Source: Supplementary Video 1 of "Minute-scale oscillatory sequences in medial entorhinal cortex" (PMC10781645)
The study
The authors record hundreds of neurons at once in the medial entorhinal cortex (MEC) of head-fixed mice that run or rest freely on a non-motorized wheel, in darkness and without rewards, and ask how activity is organized over seconds to minutes.

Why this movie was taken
It shows raw and processed two-photon data side by side for one session (mouse 60584, session 7, 484 cells). Neurons express the calcium sensor GCaMP6m (AAV1-Syn, brighter when calcium rises) and are imaged through an implanted microprism. Top left: motion-corrected fluorescence, 5-frame moving average, scale bar 100 µm. Top right: deconvolved calcium activity of single cells, shown as opacity and normalized to each cell's maximum. Bottom: raster of all cells over the session, ordered by a principal component method that ignores anatomical position; the vertical line appears to mark current time. Colour in both plots gives a cell's place in this ordering. The printed clock runs from about 2,030 to 2,823 s; playback is 4 times faster between 2,186 and 2,666 s.

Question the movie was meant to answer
How is activity distributed across the imaged tissue over time, and does a cell's place in the ordering relate to its anatomical position?

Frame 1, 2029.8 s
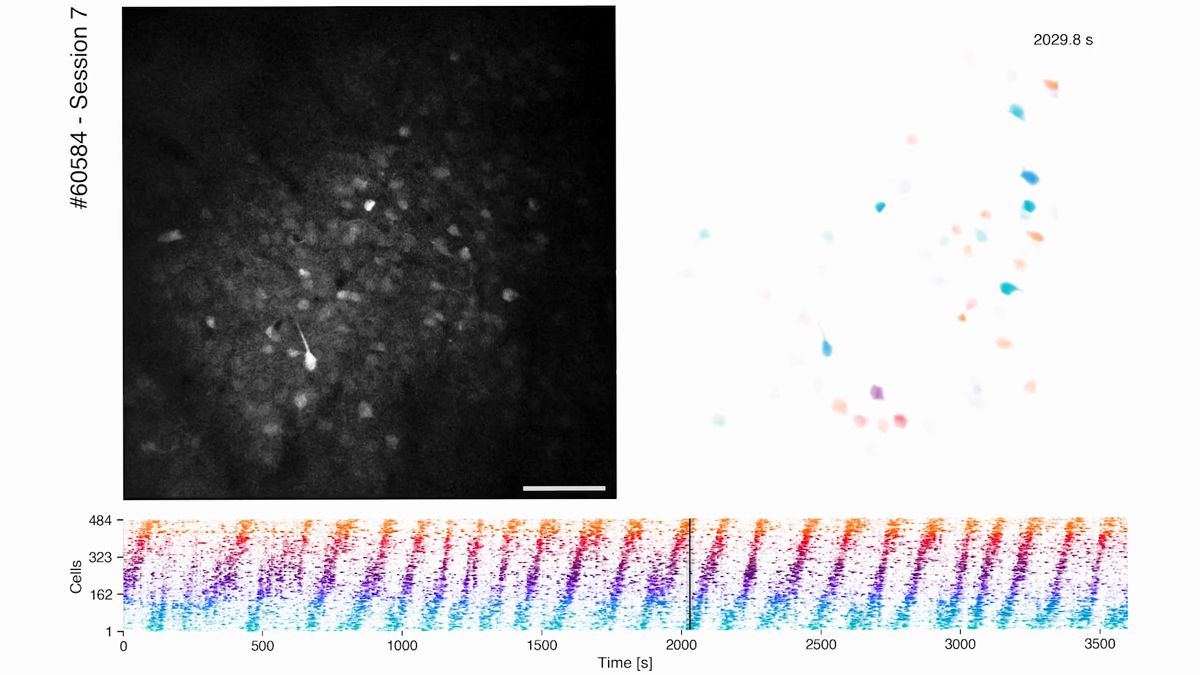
The medial entorhinal cortex is a recurrently wired network of excitatory cells and interneurons, best known for grid and other spatially tuned cells. Here the mouse has no light or reward to organize its behaviour, so slow coordination among these neurons probably arises largely within the brain, though running and arousal could contribute. Spikes let calcium into each neuron, and GCaMP6m reports this as brighter fluorescence; deconvolution estimates when the underlying activity occurred, because calcium outlasts the spikes.

Across the session the population fires in repeating sequences: activity climbs from low- to high-numbered cells in diagonal bands, usually every one and a half to three minutes (median about 140 s), far slower than synaptic transmission or theta rhythms. The movie asks whether this sequence also travels across the tissue.

At present the network appears to be passing from one cycle to the next. Most cells are quiet, and those active belong mainly to the two ends of the ordering, with few from the middle. The brightest soma, with its process also filled, and another bright cell farther up the field both belong to the early group. Early and late cells intermingle, especially along one side of the field, so this moment shows no single anatomical wavefront, though one frame cannot exclude travel.

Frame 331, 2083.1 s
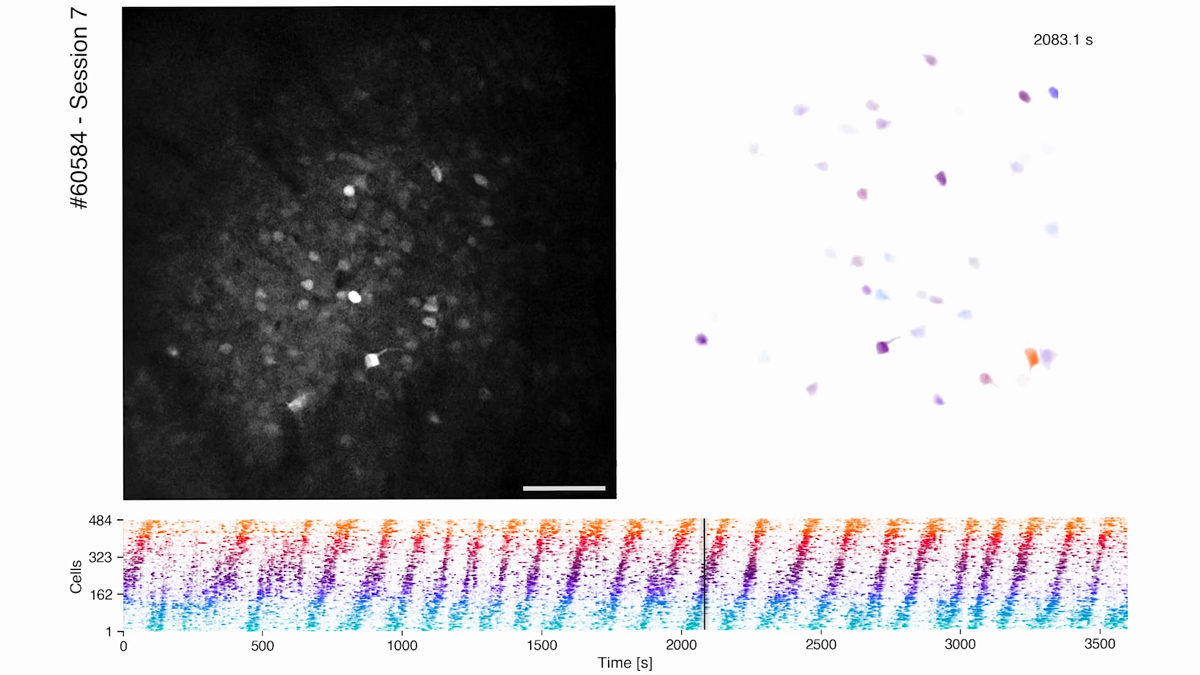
The network has moved from the start of a cycle into its middle: over about 53 s, late-group cells largely fell silent, the early group dominated, and then middle-ranked cells took over. The brightest soma of the previous frame has dimmed, and a different neuron with a filled process is now among the brightest, so activity is being handed between cells rather than held by one persistent set. GCaMP6m calcium transients typically decay within seconds, too fast for indicator lag to explain this progression. Recurrent excitation combined with slow adaptation or neuromodulation could set the pace, but the movie cannot separate these.

The early cells lay partly along one side of the field, yet the middle group is scattered across nearly all of it, with quiet neurons in between. That favours a sequence through intermixed cells over a wave crossing the tissue. The order is loose: one strongly active late-group cell is firing out of turn, so membership probably biases a neuron's timing without dictating it.

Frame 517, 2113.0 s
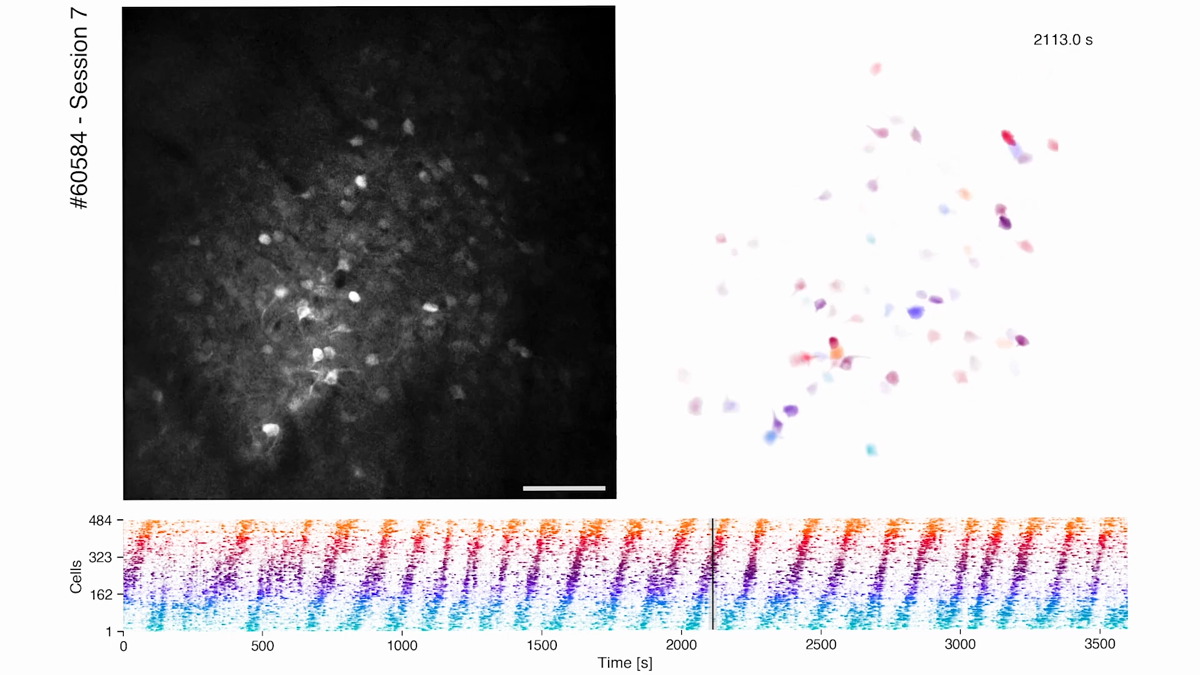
The network has moved on from the middle of the ordering into its upper-middle and late ranks over 30 s. Advance was uneven: several early-group cells fired again about 5 s in, before middle- and upper-ranked cells came to dominate. The population therefore drifts along the sequence on average, while individual neurons fire sparsely and often out of turn.

In the last 10 s or so, several neurons in the central and lower field brightened with their processes, probably because strong firing drove calcium into dendrites as well as somata. The neuropil around them brightened too, as expected if many fine processes were active at once. This local cluster mixes late, middle and early cells, while other upper-ranked cells are active far away across the field. Neighbours can thus be active together without sharing a rank, perhaps through common input, which further weakens the idea of an anatomical wave.

One central soma stayed bright throughout yet shows little deconvolved activity now. It is a middle-ranked cell that fired in bursts around 2083–2086 and 2096–2107 s, in its own phase, so its brightness probably reflects calcium still clearing after repeated firing.

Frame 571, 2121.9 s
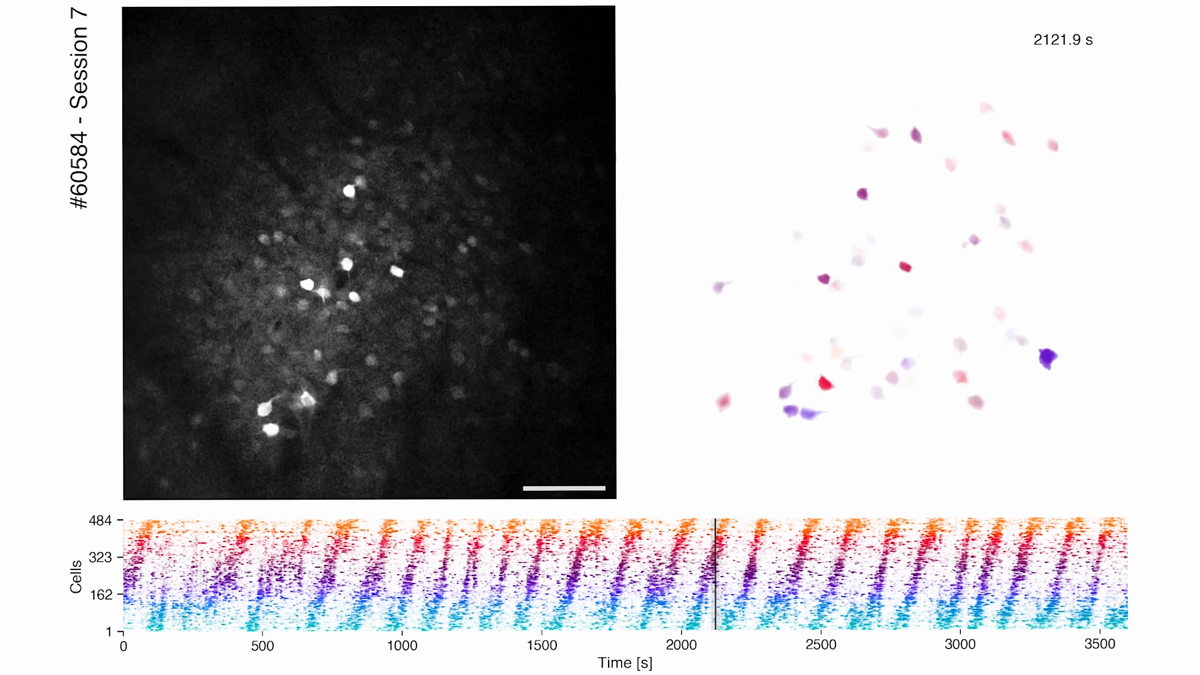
The network stays in the upper-middle to late part of the sequence, but activity is now carried by fewer neurons. Early cells are nearly silent, and the latest-ranked cells have not yet taken over. Nine seconds is well under a tenth of a cycle, so little net advance is expected.

Within this phase, neurons take turns. Two adjacent central cells brightened within about 3 s, then one roughly 100 µm to their side, then one farther up the field, and finally two in the lower field. All but one of the last pair rank upper-middle or late, yet activity jumps between distant sites, against a spreading front. The neurons probably share a slow drive but cross threshold individually.

Meanwhile, the cell with the long lateral process dimmed, so that local burst was brief. The brightest lower soma, a middle-ranked cell, is still firing, though less than near 2117 s, so it outlasts its own group's turn. Another middle-ranked cell far across the field fires strongly out of turn, so the ordering remains probabilistic.

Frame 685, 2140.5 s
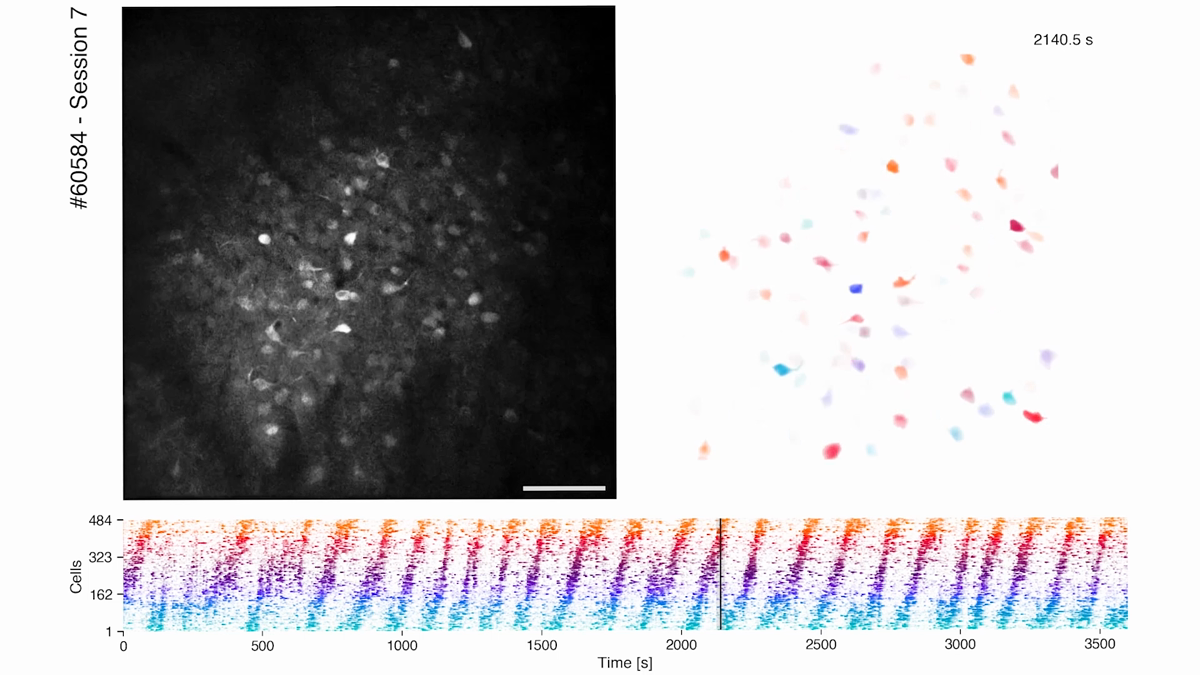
The network has moved into the late part of its sequence, and early-group cells are beginning to fire alongside, so the end of one cycle overlaps the start of the next. Late-ranked cells now span the field from top to bottom, with early cells among them in its lower half, so this handover also lacks an anatomical front.

The advance came in bursts. Around 2128–2131 s a new set of neurons lit up on both sides of the field, some with filled processes, while the bright cells of the previous frame dimmed. Deconvolved activity then thinned by about 2137 s, and at 2140.5 s many more cells are active, mostly weakly. A slow drive probably biases which ranks can fire, while brief shared input or arousal may set when they do.

The tapering central neuron stayed active for several seconds and is still bright although its deconvolved activity has weakened, consistent with calcium clearing. The out-of-turn middle-ranked cell has also faded, so its departure from the order was temporary.

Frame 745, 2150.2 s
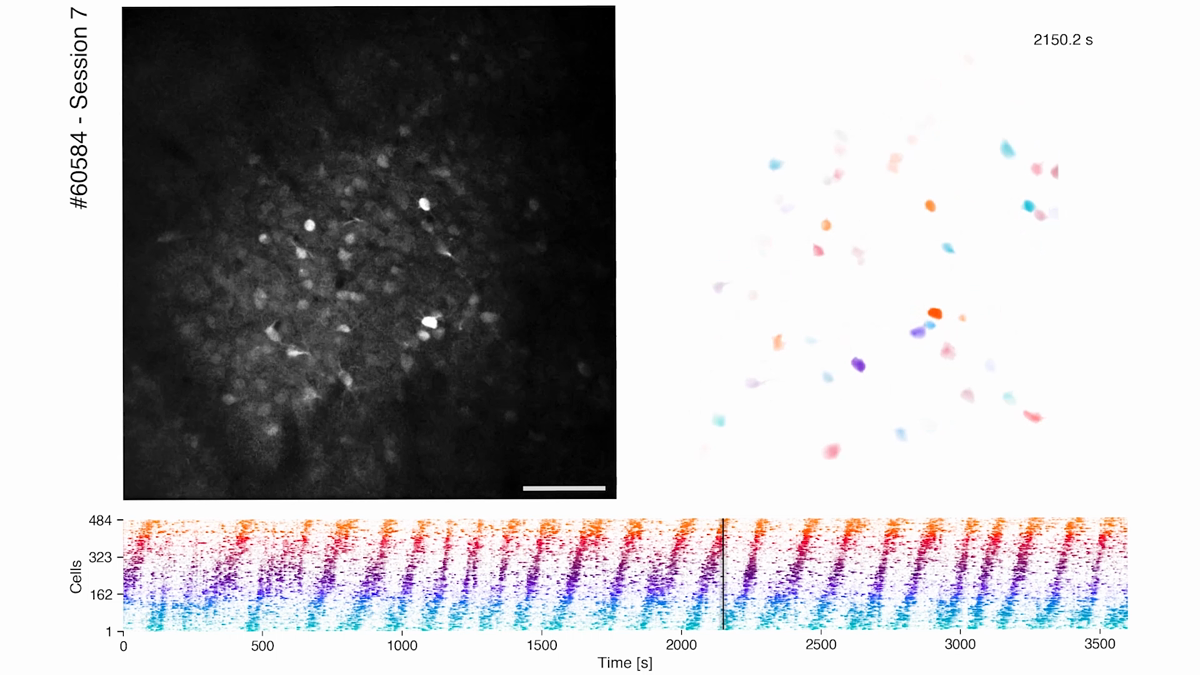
The network is still handing over from the end of one cycle to the start of the next. Late-ranked cells remain active while early-group cells fire in the upper and lower field, and fewer neurons are active overall than at 2140.5 s. The drive from the old cycle has probably waned before the new one has recruited many cells.

Neurons again take turns. A middle-ranked lower cell with a filled process fired out of turn near 2142 s. Two upper-central late cells followed by about 2145 s, then a tight lateral cluster strengthened through 2147 s, and a separate late cell lit farther up by 2148.5 s. Activity thus jumps rather than spreads.

The cluster is telling: within roughly 30 µm, an early cell was active by about 2143.7 s and a late cell came to dominate by 2147 s, with a middle-ranked cell now active beside them. Shared local input could co-recruit such neighbours, but their mixed ranks are further evidence against a map of sequence position across the tissue.

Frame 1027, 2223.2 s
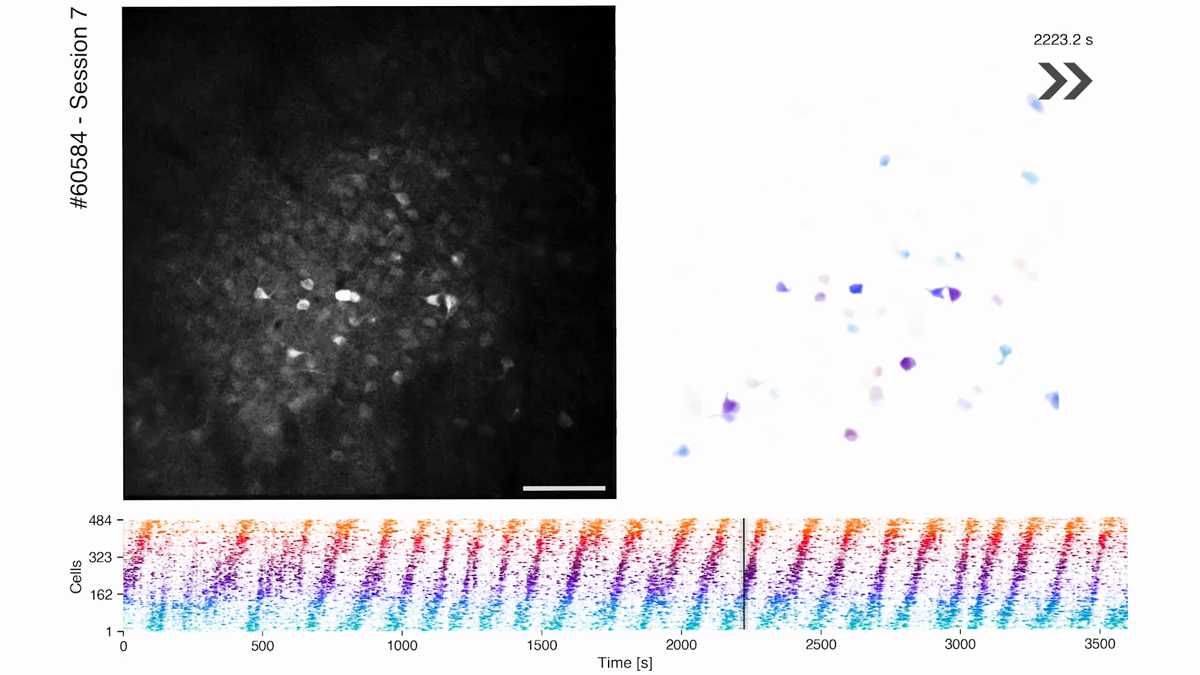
The network has finished the handover, passed through a lull, and begun climbing into its next cycle. Late- and early-ranked cells fired together until about 2166 s, then late activity faded and scattered early cells carried the network through about 2185 s. Population activity then stayed some 40% below its session average, and near 2194 s only one low-ranked cell was strongly active. By 2223.2 s lower-middle and middle-ranked cells have taken over. The pace is therefore uneven: a drawn-out handover, then faster recruitment. Recovery from adaptation before excitation rebuilds could explain this, as could a change in arousal; neither is measured here.

One lower-middle cell fired strongly near 2180 s, well ahead of its group, and is active again now, so a neuron can fire early without losing its usual place.

The active group spans the central field, with members near the upper and lower edges. Two touching lateral cells have similar ranks this time, but one such pair does not make a map, and no front crossed the tissue in the moments sampled.

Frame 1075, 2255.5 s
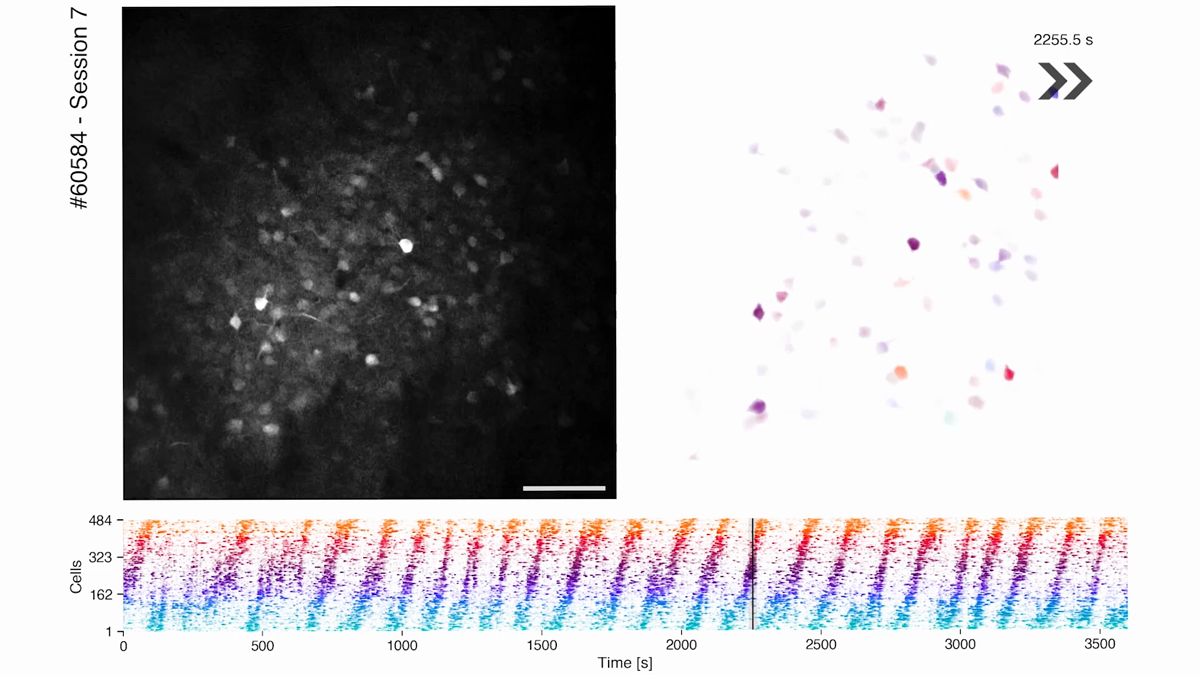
The network is climbing steadily from lower-middle and middle ranks into upper-middle ranks, with the first late cells joining. Lower-ranked activity spread widely by about 2230 s, middle ranks dominated near 2239–2246 s, and now many upper-middle neurons are weakly active while a few fire strongly. The touching central pair that led the earlier phase has dimmed, so the drive has probably moved on from its group.

Membership still only biases timing. One upper-central neuron was bright near 2239 s, faded, and is now brightest with strong deconvolved activity, so a cell can fire more than once during its phase. Near 2239 s, a lower-ranked cell fired out of turn beside a middle-ranked neuron with a filled process, possibly through shared local input.

A lower cell flared near 2246 s, several upper and lateral cells stood out at 2249 s, and strong activity now also lies on the opposite side. These shifts show no consistent direction, further evidence against a travelling front.

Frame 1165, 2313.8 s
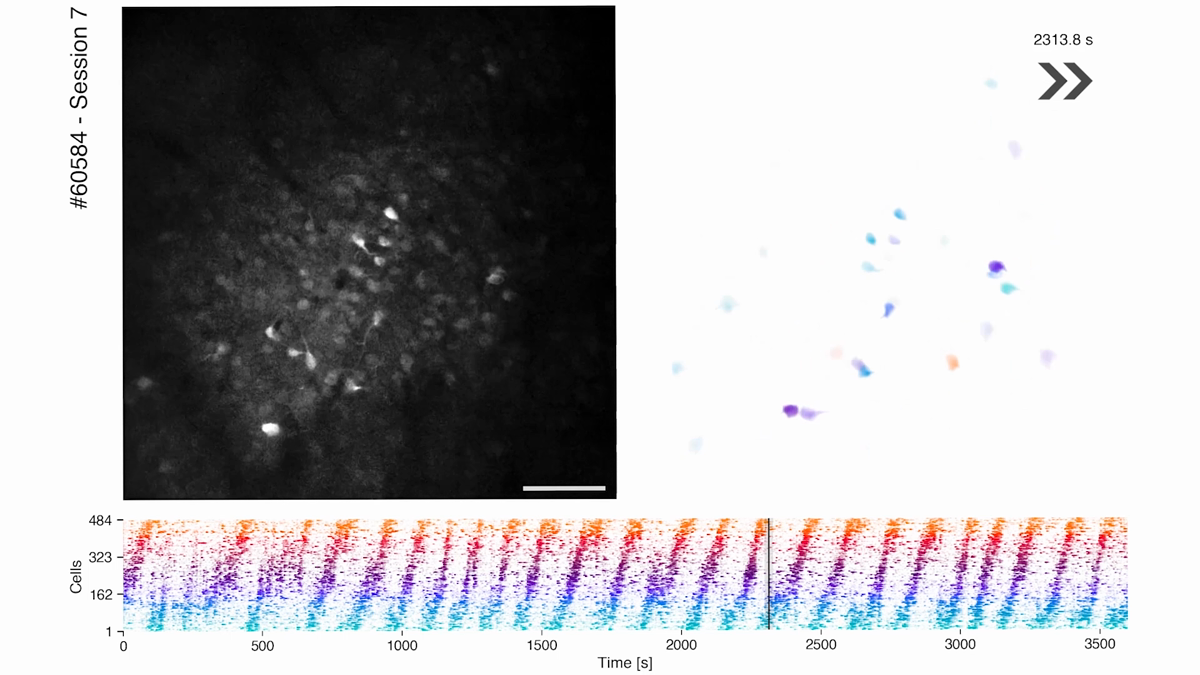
The network has completed its climb and handed over to a new cycle. Upper-middle and late cells were widely active at 2265 s. By 2275 s the late group was firing alongside a few early cells. The two overlapped until about 2300 s, then late activity faded; early cells now fire with the first lower-middle cells. Late activity last peaked near 2149 s and peaked this time near 2281 s, so this cycle took roughly 130 s. Activity thinned again at the handover, as expected if adaptation or falling drive ends one cycle before the next has recruited many cells.

A late cell bright from 2275 s was joined near 2294 s by two close neighbours, at least one of them early-ranked. All three are dimming with little deconvolved activity, probably as calcium clears. Shared input at the handover could explain this mixed-rank cluster, which again argues against an anatomical map.

One cell near the lower edge, ranked between the lower-middle and middle groups, fired at 2265 s, after its group's main volley, and is firing strongly again now, ahead of most of its group. Its rank therefore marks a preferred phase around which its firing scatters.

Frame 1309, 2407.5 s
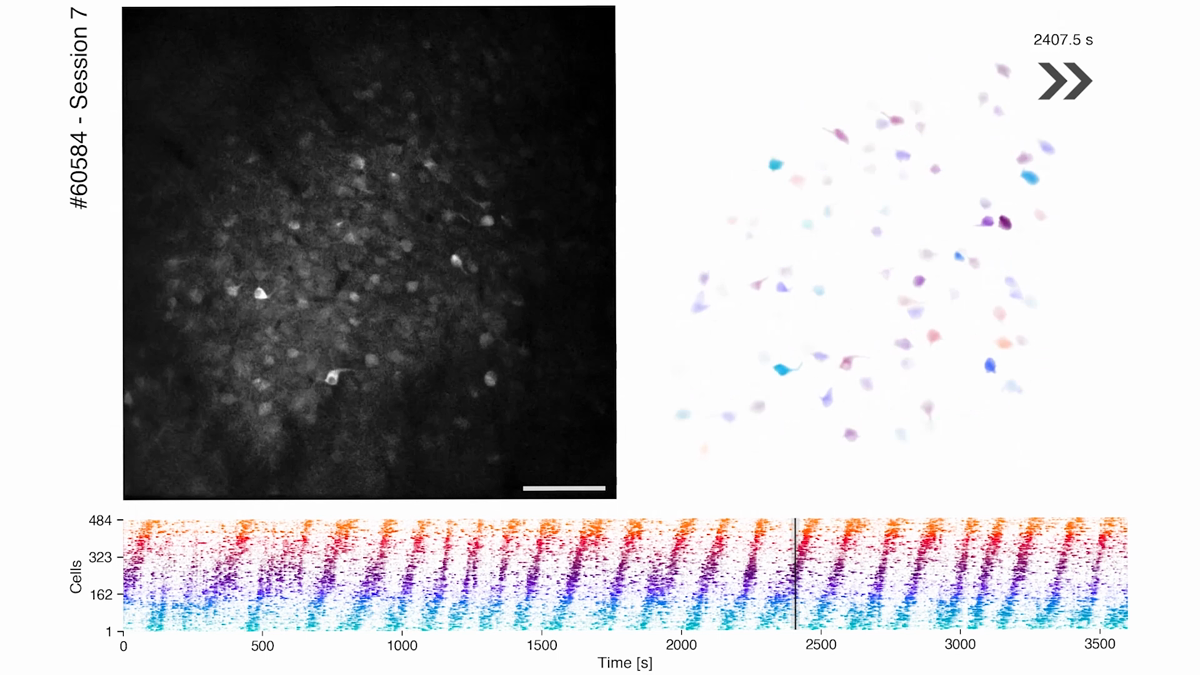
The network has lingered in the early and lower-middle part of its cycle, then climbed into middle ranks, with upper-middle cells beginning to join. In the previous cycle, lower-middle activity gave way to upper-middle within about 32 s; this time it took most of 94 s. Early cells, with a few strong late cells, were still active at 2330 s. Mixed, mostly weak firing followed at 2343 s, and the population was sparse again at 2359 s. Middle ranks took the lead from about 2391 s, and many neurons are weakly active now.

The lower-middle group shows a real stall: it stayed active from about 2314 s until now, roughly twice as long as in the previous cycle. The lower-edge cell fired again near 2359 s, this time with its own group. Probably the drive that recruits the next ranks was too weak to advance the sequence; reduced arousal is one possible cause, but it is not shown here.

At 2391 s, strong cells clustered toward one side, yet by now similar ranks span the field, so that bias was temporary. A few early cells still fire strongly out of turn.

